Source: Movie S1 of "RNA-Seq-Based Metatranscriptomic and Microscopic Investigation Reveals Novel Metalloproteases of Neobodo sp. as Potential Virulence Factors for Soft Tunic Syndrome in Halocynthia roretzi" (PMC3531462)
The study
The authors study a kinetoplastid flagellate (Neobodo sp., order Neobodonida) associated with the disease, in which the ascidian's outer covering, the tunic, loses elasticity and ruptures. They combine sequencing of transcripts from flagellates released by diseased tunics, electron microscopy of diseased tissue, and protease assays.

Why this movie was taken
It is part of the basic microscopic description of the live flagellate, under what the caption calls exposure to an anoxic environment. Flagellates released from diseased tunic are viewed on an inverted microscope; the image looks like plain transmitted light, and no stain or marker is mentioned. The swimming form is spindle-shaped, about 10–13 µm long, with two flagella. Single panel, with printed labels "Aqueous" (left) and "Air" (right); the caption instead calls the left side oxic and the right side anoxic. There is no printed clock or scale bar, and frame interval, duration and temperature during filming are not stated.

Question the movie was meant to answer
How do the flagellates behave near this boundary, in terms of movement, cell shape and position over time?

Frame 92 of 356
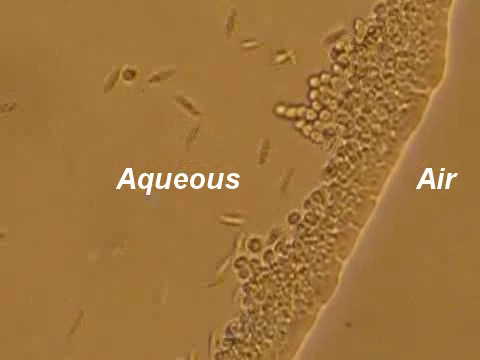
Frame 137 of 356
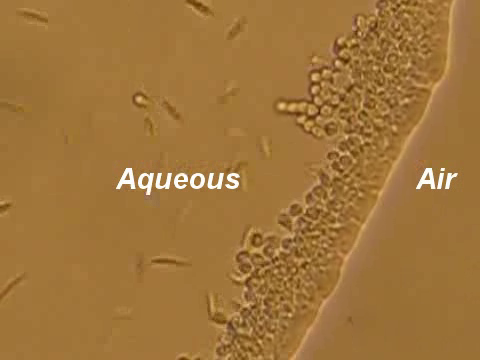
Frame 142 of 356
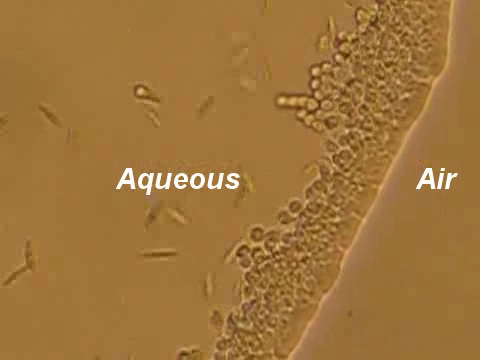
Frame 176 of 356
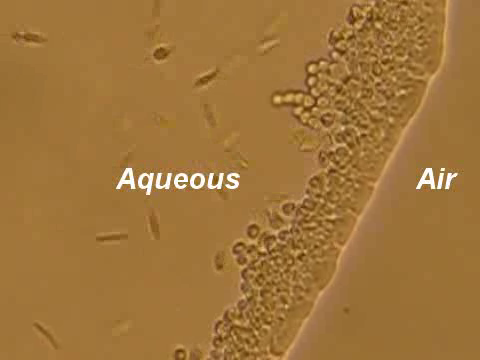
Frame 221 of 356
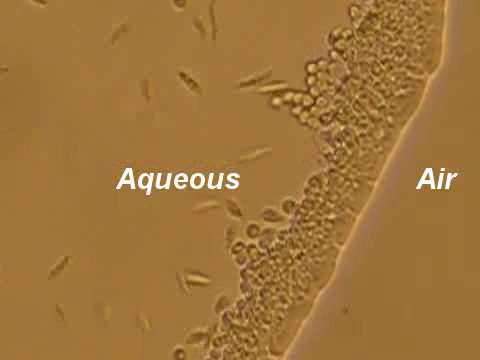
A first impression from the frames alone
A rounded cell travels independently and, for part of its run, has a point that leads. Seen: the sphere zigzags, then moves along the band while the packed cells and meniscus barely shift. It often advances with no focused spindle touching it, looks pear-shaped or pointed near 137-142, and has a leading point in part of the 181-193 run. Inference: it may be a rounded flagellate with working flagella, which would mean rounding and loss of motility are separable. If so, the still cells in the band may be held or inactive rather than unable to swim because of their shape. Self-propulsion is unproven because unseen swimmers at another depth could push it.

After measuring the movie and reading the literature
A rounded parasite cell that keeps moving
One round cell among swimming sea-squirt parasites makes fast back-and-forth dashes, several with no visible neighbour touching it, so it may still be swimming by itself, although being pushed or towed by other cells is not ruled out.

What cannot be tested comes first. The movie has no beads or dead spheres in open water, no resolved flagella and no identity marker. The claim rests on one free round cell in one movie.

Most swimmers are spindles and most round cells sit still in a band at the water's edge. One round cell does not. I followed it from the first frame until it left at about frame 214, except for a block-damaged stretch (25-34) and a poor patch near 160. The band and a speck on the air side shift together by about 51 pixels over this time, which is stage or camera drift. After correction the cell still travels about 195 pixels, 68 of them in frames 104-214. The frame interval is unknown, so real speed is too.

The bursts are the strongest evidence. Between frames 105 and 120 the cell darts left and right by up to 17 pixels per frame. Steps above 6 pixels make up 29 of 213, against 0 of 98 for one resting sphere tracked identically at the band's edge. That excludes measurement noise, not pushing, since the resting sphere may be stuck.

A repaired contact test, which finds known contacts, gives mixed results. Of 25 usable large steps, 10 have no dark object within 24 pixels, or 6 counting objects of any contrast. Speed is not higher near other objects. Against self-propulsion, large steps almost vanish when nothing is within 40 pixels (1 of 26, or 0 of 23), so a nearby swimmer's flagella or wake may still matter. Swimmers show no matching common drift.

The first reader's 'leading point' fails as stated: in neither of two stretches does it securely lead. At 136-150 it points away from the motion and mostly disappears when the video refreshes at frame 151. At 171-197 it matches the heading by eye only, and the cell then jumps the other way.

I put self-propulsion at about 60% and a passive ball struck, entrained or towed by swimmers at about 33%; algae are known to throw beads in jumps. The paper calls round cells cysts with flagella against the body and, in the passages read, reports no round-cell motion, yet Figure 2D shows a round cell with two projecting flagella. The nearest precedent I opened is the beating flagellum of rounded Trypanosoma cruzi amastigotes. The specialist encystment paper could not be opened. What may be new is free travel of one rounded cell of this parasite. That band cells are merely held is untested.

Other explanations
1. Passive sphere knocked, entrained or towed by swimmers, including by unseen flagella (about 33%). For: repeated touching (frames 54-63, 120-123, 131-135, 173-178); large steps nearly absent when nothing is within 40 px; swimming algae throw passive beads in rare large jumps. Against: 6-10 of 25 large steps with no object within 24 px, no speed increase near objects, and algal jumps need nearly head-on encounters.

2. Fluid flow (about 3%). Against: no matching mean drift in swimmers (links capped at 10 px, so biased to slow cells), and rapid reversals.

3. Drift, tracking error or dropped blocks as the whole cause (about 2%). Drift accounts for about 51 of 235 px; the resting sphere excludes tracker jitter. Compression does alter shape, and a dropped block can turn two small steps into one large step.

4. Self-moving cell of another kind, or a host cell (about 2%). No marker was used; size and look match the band's round cells.

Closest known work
Nearest opened: PMC10128032 (passages). Trypanosoma cruzi amastigotes, a rounded stage thought inert, keep a beating flagellum (about 0.7 Hz), inside and outside host cells. Same: a rounded kinetoplastid can keep an active flagellum. Different: species, stage, and it reports beating; I did not see free travel in the passages read. Left as new: possible free travel of one rounded cell of this tunic parasite.

PMC3531462 (source): rounding, and a round cell with flagella; no round-cell motility found.
PMC4992151: passive beads jump when entrained by swimming algae; supports the main rival.
PMC4632471: cites Nawata et al. 2015 on encystment and excystment of Azumiobodo hoyamushi, which with Hirose et al. 2012 was not retrievable and may already describe this.
PMC4253000: nothing on cyst motility in passages read.
PMC10470501 (abstract only): commentary on amastigote flagella.

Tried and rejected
A first automatic tracker started on the wrong object and locked onto the label; replaced by hand-placed anchors plus local refinement. One-frame band registration underestimated drift (56 against 68 px over 10-frame chains to frame 351), so 5-frame chains were used. A first speck tracker hopped between specks and was replaced. Two proximity tests merged the sphere with its own halo and were replaced by one that passes known contacts. The angular measure of the point was too noisy to show leading. The 136-150 point was rejected as evidence of polarity because it does not lead and mostly vanishes at a keyframe. The Figure S3 image could not be opened.

